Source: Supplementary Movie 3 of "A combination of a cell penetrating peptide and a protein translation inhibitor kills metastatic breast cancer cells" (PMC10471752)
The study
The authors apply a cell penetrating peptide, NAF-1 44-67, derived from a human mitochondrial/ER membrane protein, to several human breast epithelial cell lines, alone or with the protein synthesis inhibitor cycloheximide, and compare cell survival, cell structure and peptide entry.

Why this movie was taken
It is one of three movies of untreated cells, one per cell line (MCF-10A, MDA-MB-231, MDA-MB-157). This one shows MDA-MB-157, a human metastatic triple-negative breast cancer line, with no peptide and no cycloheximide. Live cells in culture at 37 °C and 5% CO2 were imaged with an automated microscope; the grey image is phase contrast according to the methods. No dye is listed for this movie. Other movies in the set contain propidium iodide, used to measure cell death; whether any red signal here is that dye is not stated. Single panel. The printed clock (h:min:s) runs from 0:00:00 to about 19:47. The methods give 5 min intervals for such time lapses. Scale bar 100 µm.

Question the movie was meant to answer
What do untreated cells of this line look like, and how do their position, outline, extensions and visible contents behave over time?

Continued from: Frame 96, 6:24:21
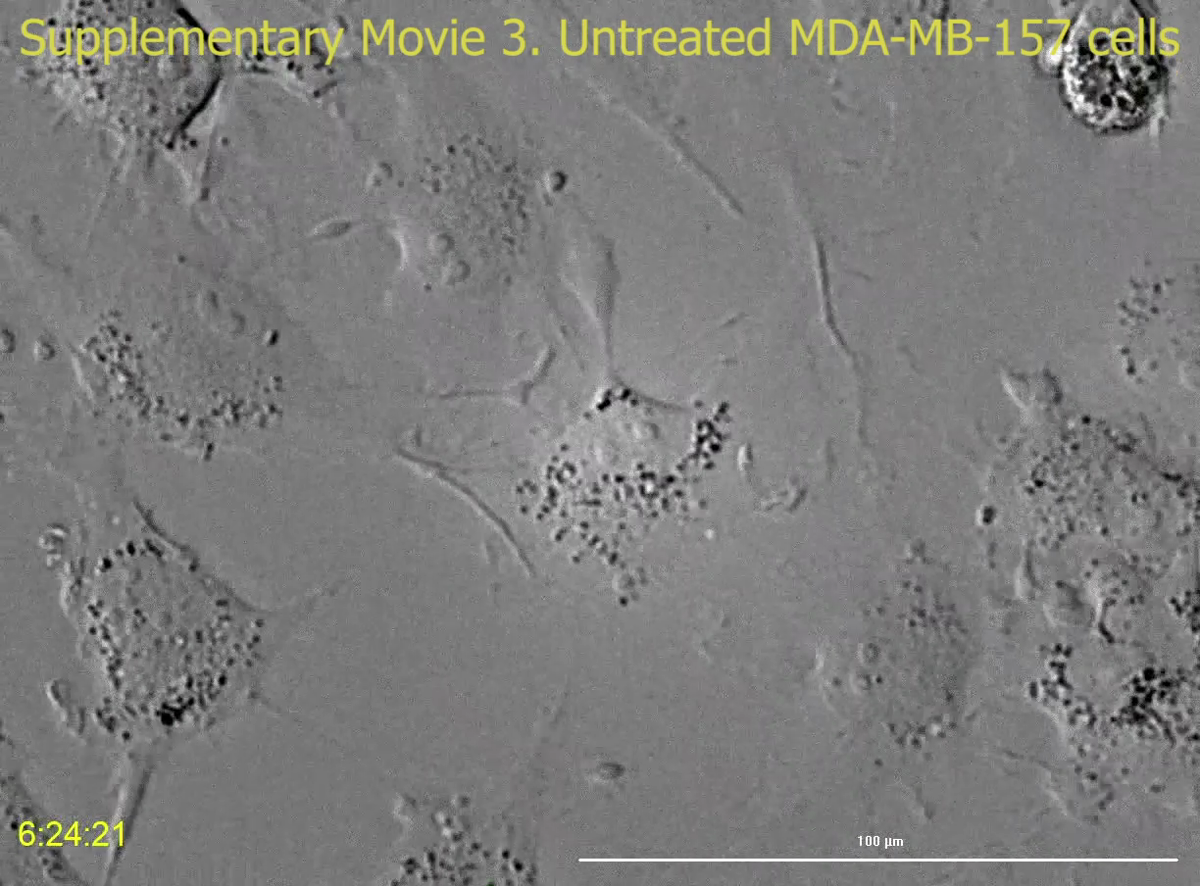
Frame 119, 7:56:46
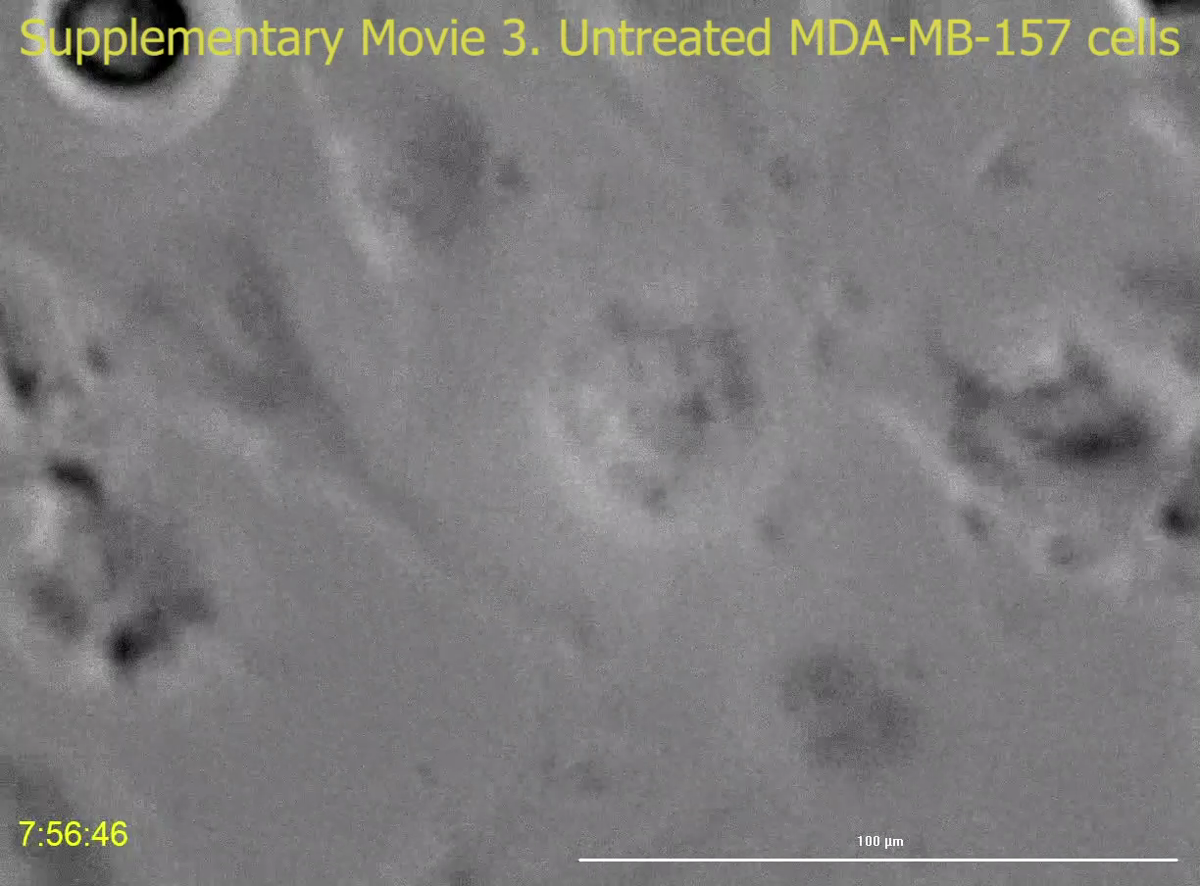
The upper-left cell gives up most of its attachment. It is spread with trailing strands at 6:24, withdraws them as it compacts, and by 7:42 has a smooth, rounded outline about 22 µm across. The final frame is defocused but still shows it round. Cortical actomyosin tension combined with loss of adhesions would do this. Mitotic entry is plausible, as another cell here apparently divided, but detachment or early death remain possible without visible chromosomes.

The central cell loses its anchored upper corners between 6:38 and 6:53, and its granules then crowd into a compact body with nucleoli still visible. The lower-left cell draws in its tail by 6:38 and later narrows. The left-hand cell instead sends out a long process toward the lower right, reaching some 50 µm beyond its granules by 6:54, and keeps it. A loose strand lay along the far part of that path at 6:34, so the process may have followed or joined it. At the right, processes retract into a spindle, then a granular cell spreads leftward by 7:42.

A red particle about 2 µm wide appears there at 6:38 and shifts among these cells. If it is propidium iodide, it probably marks DNA-containing debris, since it is much smaller than a nucleus.

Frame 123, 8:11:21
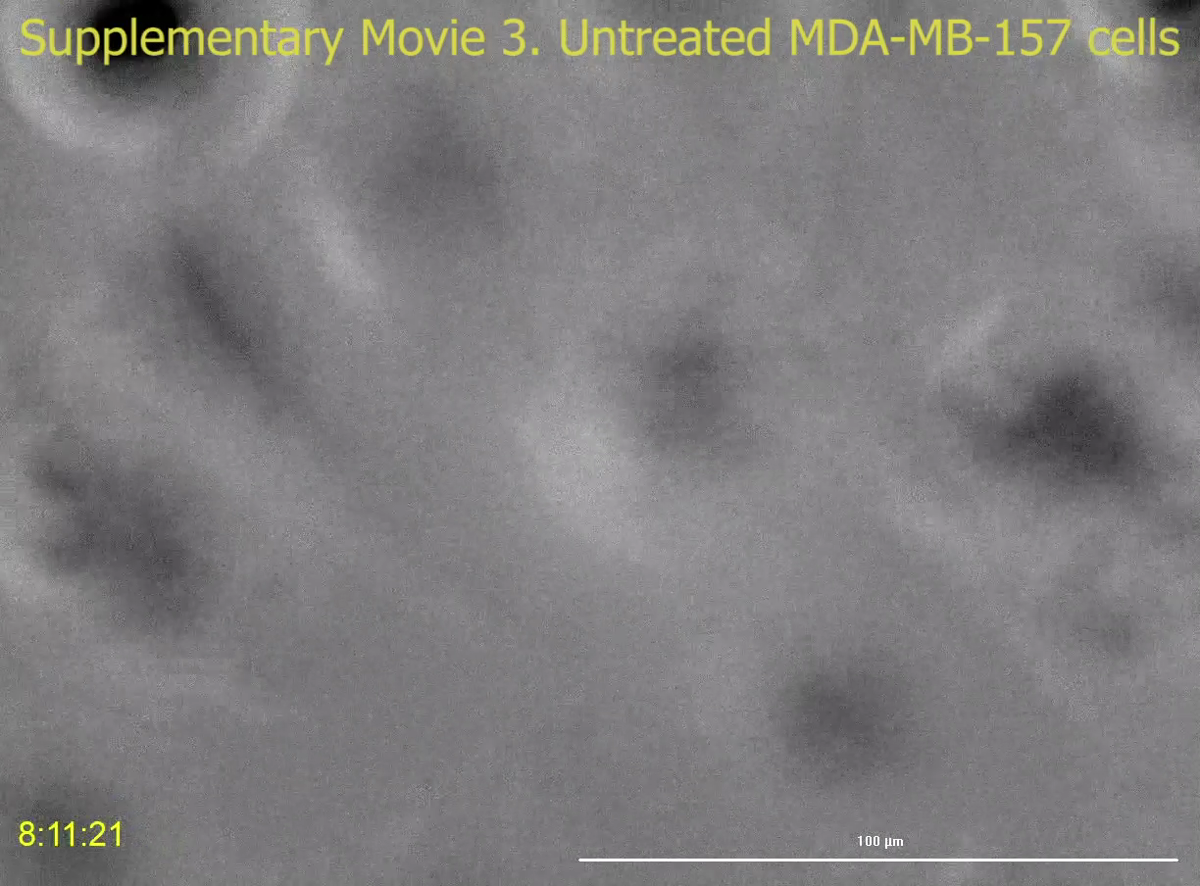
The field is out of focus for all of these fifteen minutes, so cell outlines can be followed only coarsely and individual granules not at all. The cells largely hold their ground. The lower-left cell's dark, granule-rich lower end shifts roughly 6 µm upward by 8:06, while the cell below the centre does not, so local contraction of that margin is likely. The central cell's contents appear darker on one side and the right-hand cell's contents show an extra streak on the side facing it by 8:06, but without resolvable granules neither can be read as transport.

The left-hand cell keeps its long process and shows a pointed opposite end by 8:06, so it remains polarised and attached.

The upper-left cell stays round, without elongation or a waist, so mitosis, detachment and early death remain open. The final frame is the most blurred; the cells' soft outlines there are not evidence of rounding or death.

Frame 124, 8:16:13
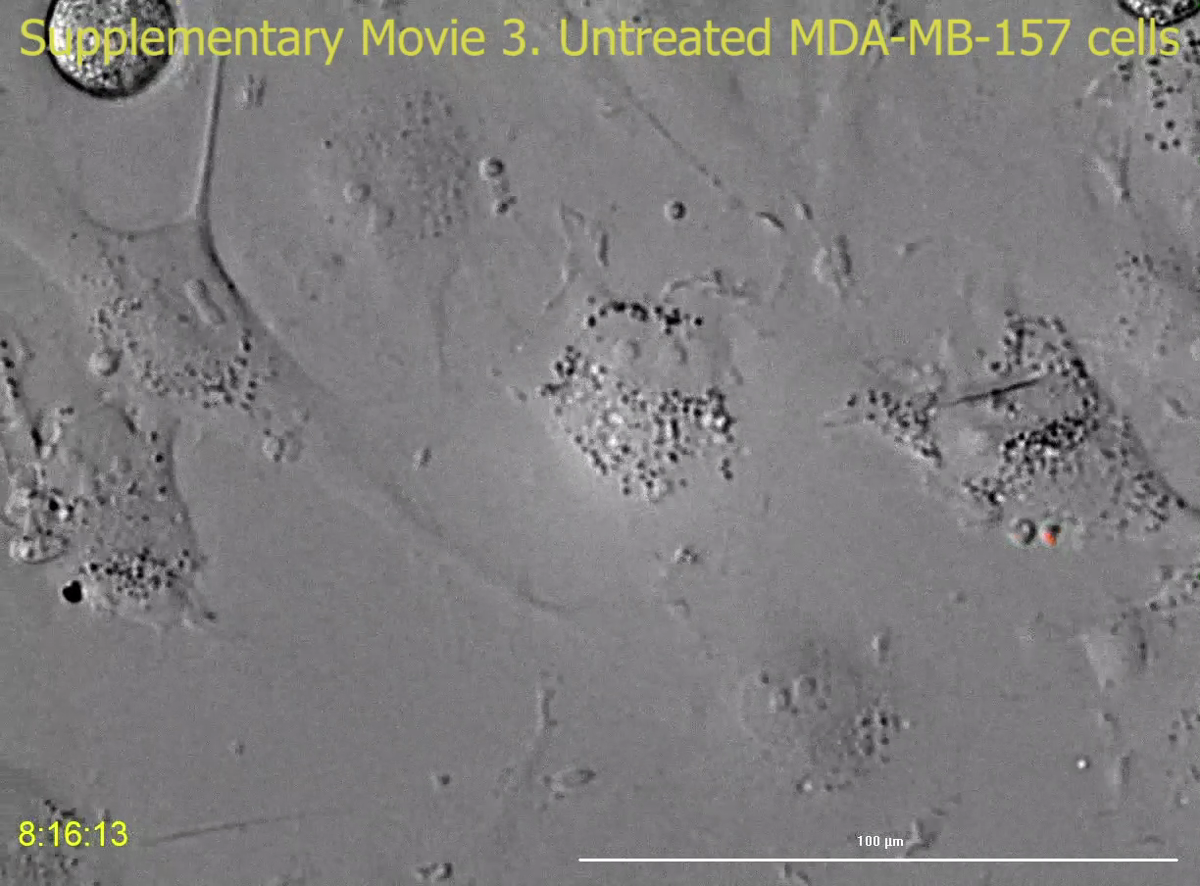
The attached cells remain intact and under tension. With focus restored, nucleoli are visible again in the central, left-hand and lower central cells, so the blurred frame hid them and marked no change in health. Little else can be assigned to these five minutes.

The left-hand cell's pointed end resolves into a taut strand at least 25 µm long. Its margin bows inward between this strand and another corner, while the opposite process still trails to the lower right. Actomyosin tension pulling against separate adhesions probably sets this shape; whether the strand is advancing or being left behind is unclear.

The upper-left cell keeps a smooth, sharp outline about 22 µm across and granular contents, with no waist or blebs, so its state is still unresolved.

The red signal lies in one of two small round bodies, about 4 µm wide, beside the right-hand cell. If it is propidium iodide, this favours a membrane-bound fragment of a dead cell over staining of the granular cell itself, whose interior shows no red.

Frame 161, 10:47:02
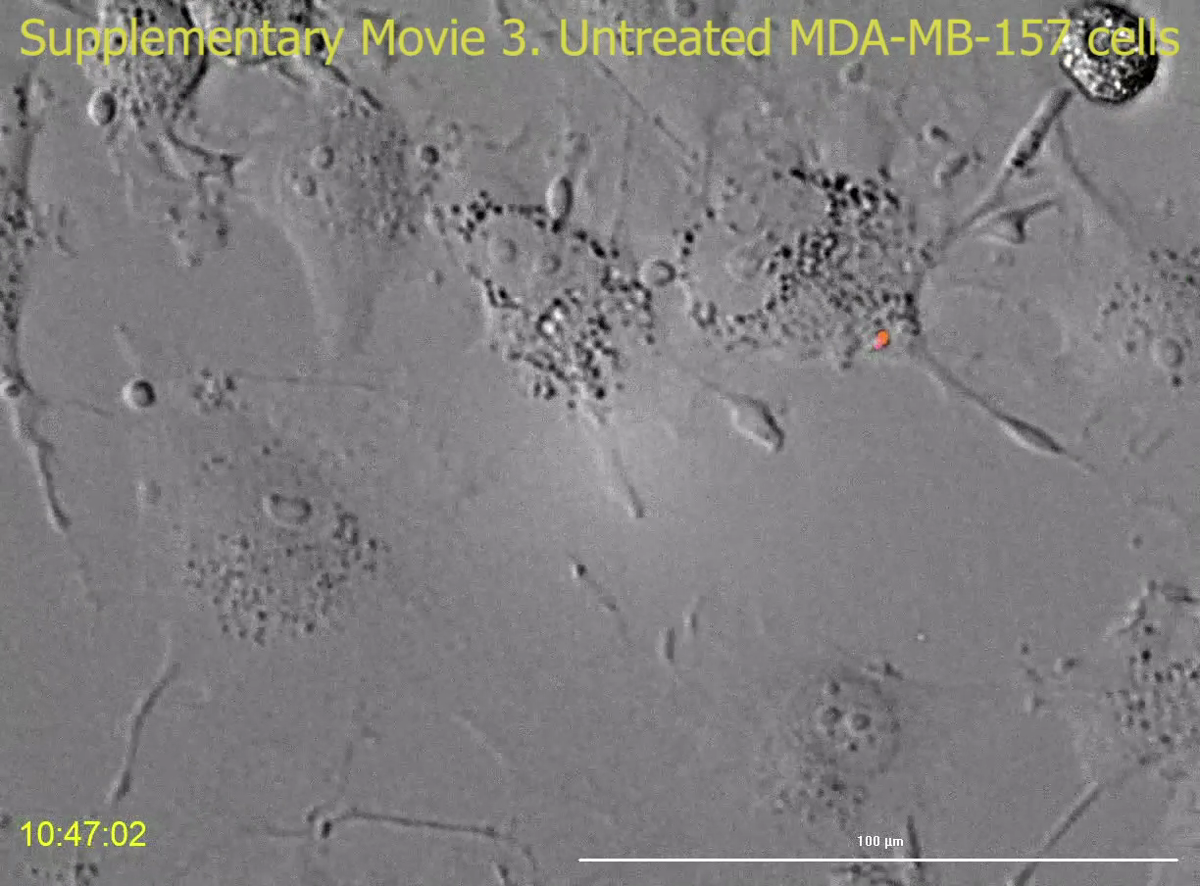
The rounded upper-left cell divides, which favours mitosis over detachment or death. It is still a sphere at 9:19 and a two-lobed dumbbell five minutes later; by 9:34 two granular bodies, each about 16 µm across, sit side by side, close to what halving a 22 µm sphere would give. By 10:22 they lose their round outlines, and spread granular cytoplasm occupies that site at 10:47, consistent with adhesions reforming. Chromosomes stay invisible.

The left-hand cell's long process proves to be its front. Its tip fans out at 8:40, the opposite strand slackens and disappears by 9:05, and the nucleus then travels nearly 40 µm along the process before the cell flattens.

The right-hand granular cell repeatedly extends and replaces arms, moving roughly 45–50 µm until it almost meets the central cell. The red particle travels with it, so it is probably stuck to, or taken up by, this living cell. A round granular cell at the upper right remains unexplained.

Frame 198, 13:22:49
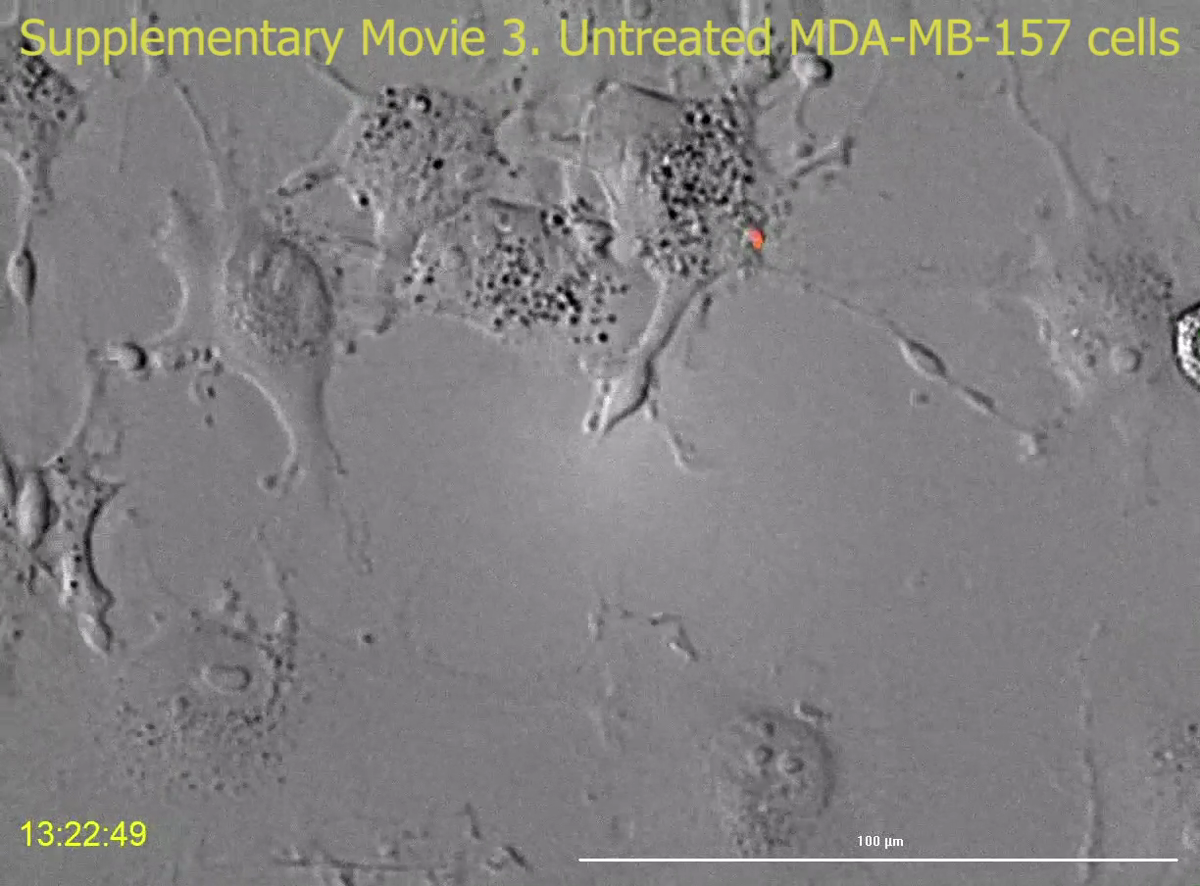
Three granule-rich cells now gather into a contacting group. The right-hand cell first pulls back from the central cell, sends a granule-filled arm past it by 12:00, then surges about 15 µm against it by 12:34. A third cell enters from the top and settles along the central cell's upper margin. The central cell's own lower lamella spreads, narrows to a process and is gone by 13:22, perhaps because contact redirects actin protrusion, though such extensions also turn over without contact.

As the right-hand cell leaves, its trailing strand stretches from roughly 35 to over 50 µm and gains a second swelling. That fits a rear tether still gripping the substrate, with cytoplasm caught in beads. The red particle stays with the cell.

The left-hand cell crawls steadily, about 20 µm relative to the lower central cell.

The round upper-right cell leaves its strand after 11:11, moves some 40 µm and lodges beside a flat cell. It never spreads or shows red, so it is loosely attached, but its viability is undetermined. Another red body appears briefly at the right edge near 12:00; its source is outside view.

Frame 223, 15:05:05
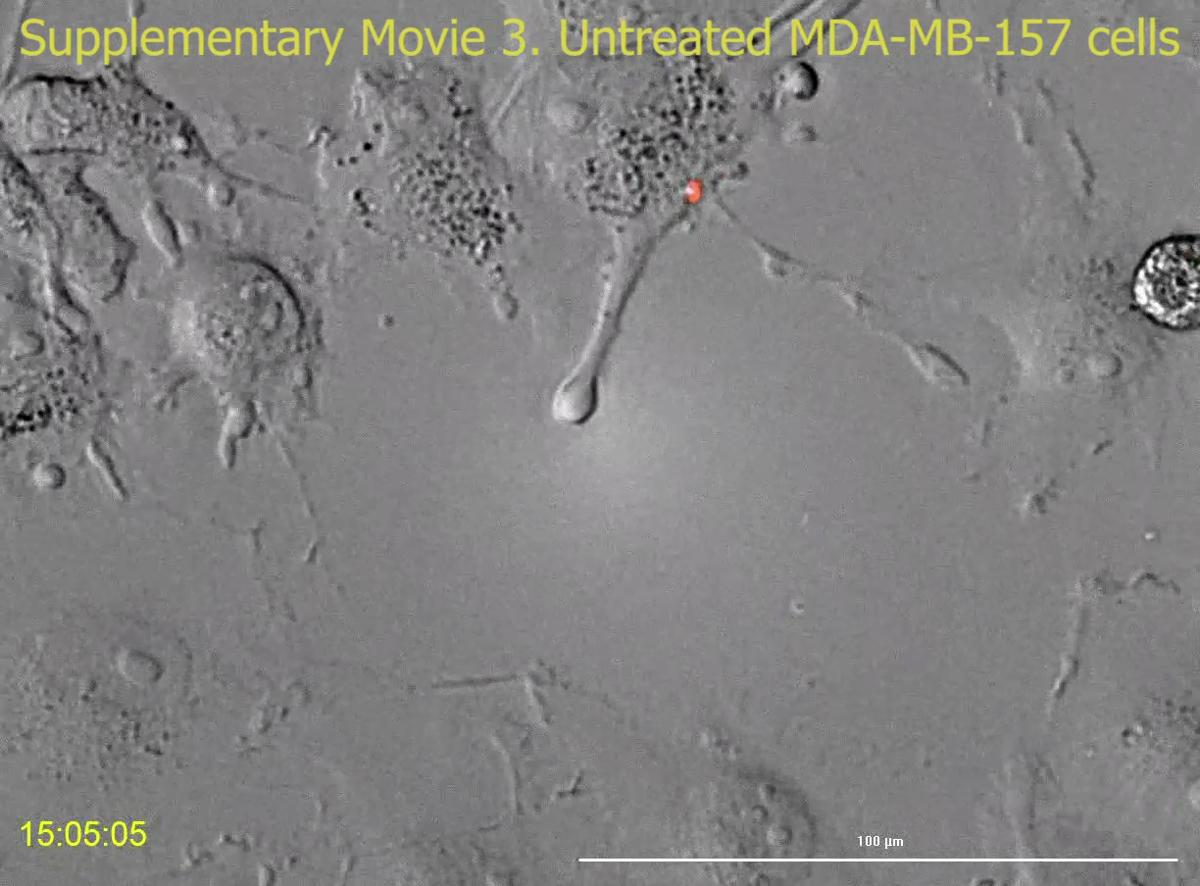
The three-cell group breaks apart, so contact was temporary, as expected if adhesions between these mesenchymal-like cells are weak. The third cell leaves first: it narrows at 13:56, passes along the upper margin of the cell on the group's left, and ends about 45 µm from where it began. By 15:05 the central and right-hand cells have also separated.

The right-hand cell's lower process briefly fans into a lamella at 13:37–13:56, collapses into lobes, then becomes a straight stalk with a bulbous tip. Its length stays near 40–45 µm from 14:21 to 15:05, so it is probably an anchored remnant of that lamella rather than new outgrowth. Along the cell's other tether, the outer swelling slides inward and merges with the main one by about 14:55. The main one scarcely moves while the cell backs away, so the stretch between them grows from about 34 to 51 µm: adhesions beyond the swelling seem to let go while those near it hold. The red particle still travels with the cell, which shows no wider staining.

The cell on the group's left, the upper-middle cell of earlier notes, lengthens its lower process until 13:56, loses most of it by 14:16, and compacts. Its visible nucleolus and remaining strands argue against death and against mitosis already under way, though not against preparation for it.

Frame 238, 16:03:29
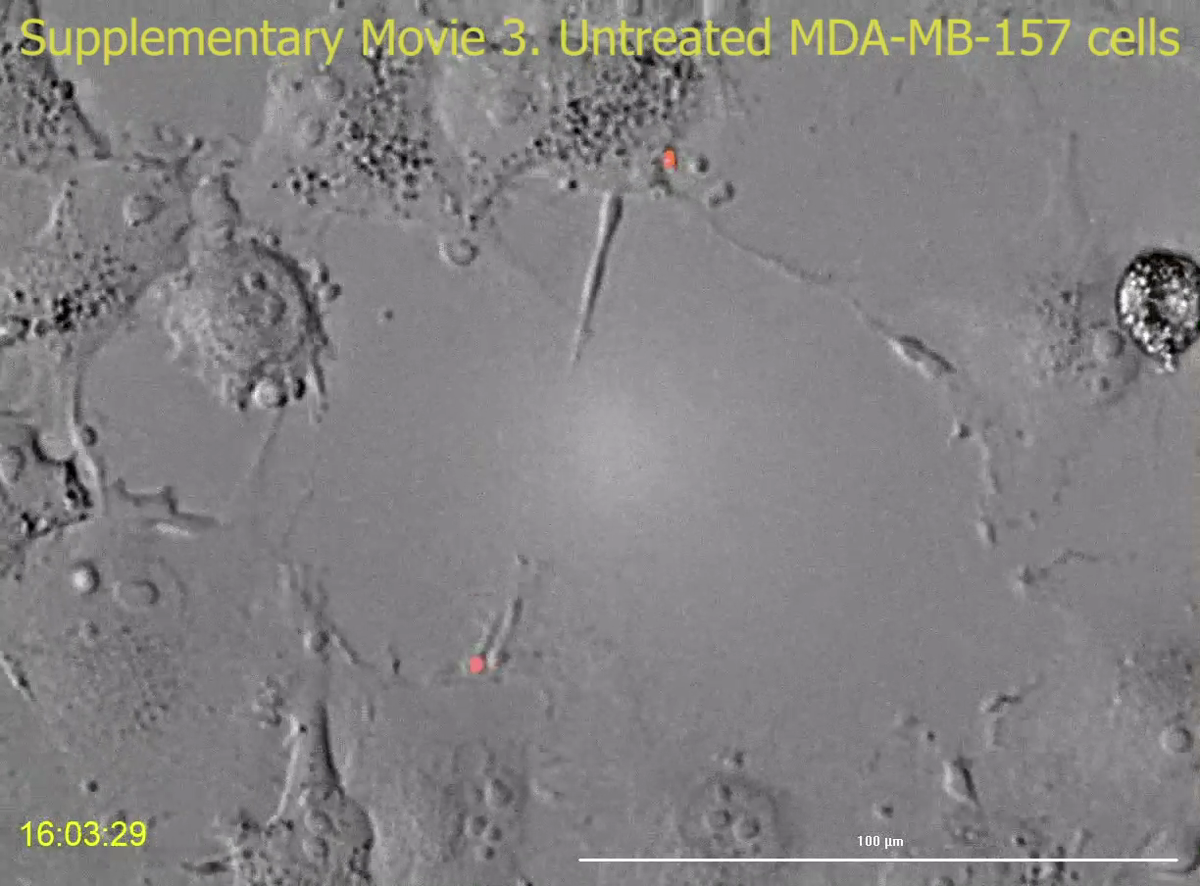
The right-hand cell now empties its stalk back into its body, supporting an anchored remnant over new outgrowth. The bulb at the tip elongates by 15:24, its swelling moves toward the cell, and by 16:03 a thin taper about 30 µm long remains, down from roughly 39 µm. Weakened tip adhesions and cortical tension would produce this. The other tether holds, its swelling moving only about 4 µm inward, so adhesions release independently.

The compact two-nucleolus cell stays nearly stationary, while short projections and bleb-like bulges turn over at its margin. Its nucleoli remain visible for the hour, so its nucleus is still intact; it could be contracting only, or preparing to divide. A granular neighbour spreads against it, then trails a long process downward behind a concave edge. The lower-left flat cell advances about 12 µm, mostly before 15:34.

A second red body, about 2.5 µm wide, appears over cell-free substrate at 15:44, travels some 26 µm in ten minutes and stops near a strand below. If this is propidium iodide, it is probably drifting debris; no attached cell turns red.

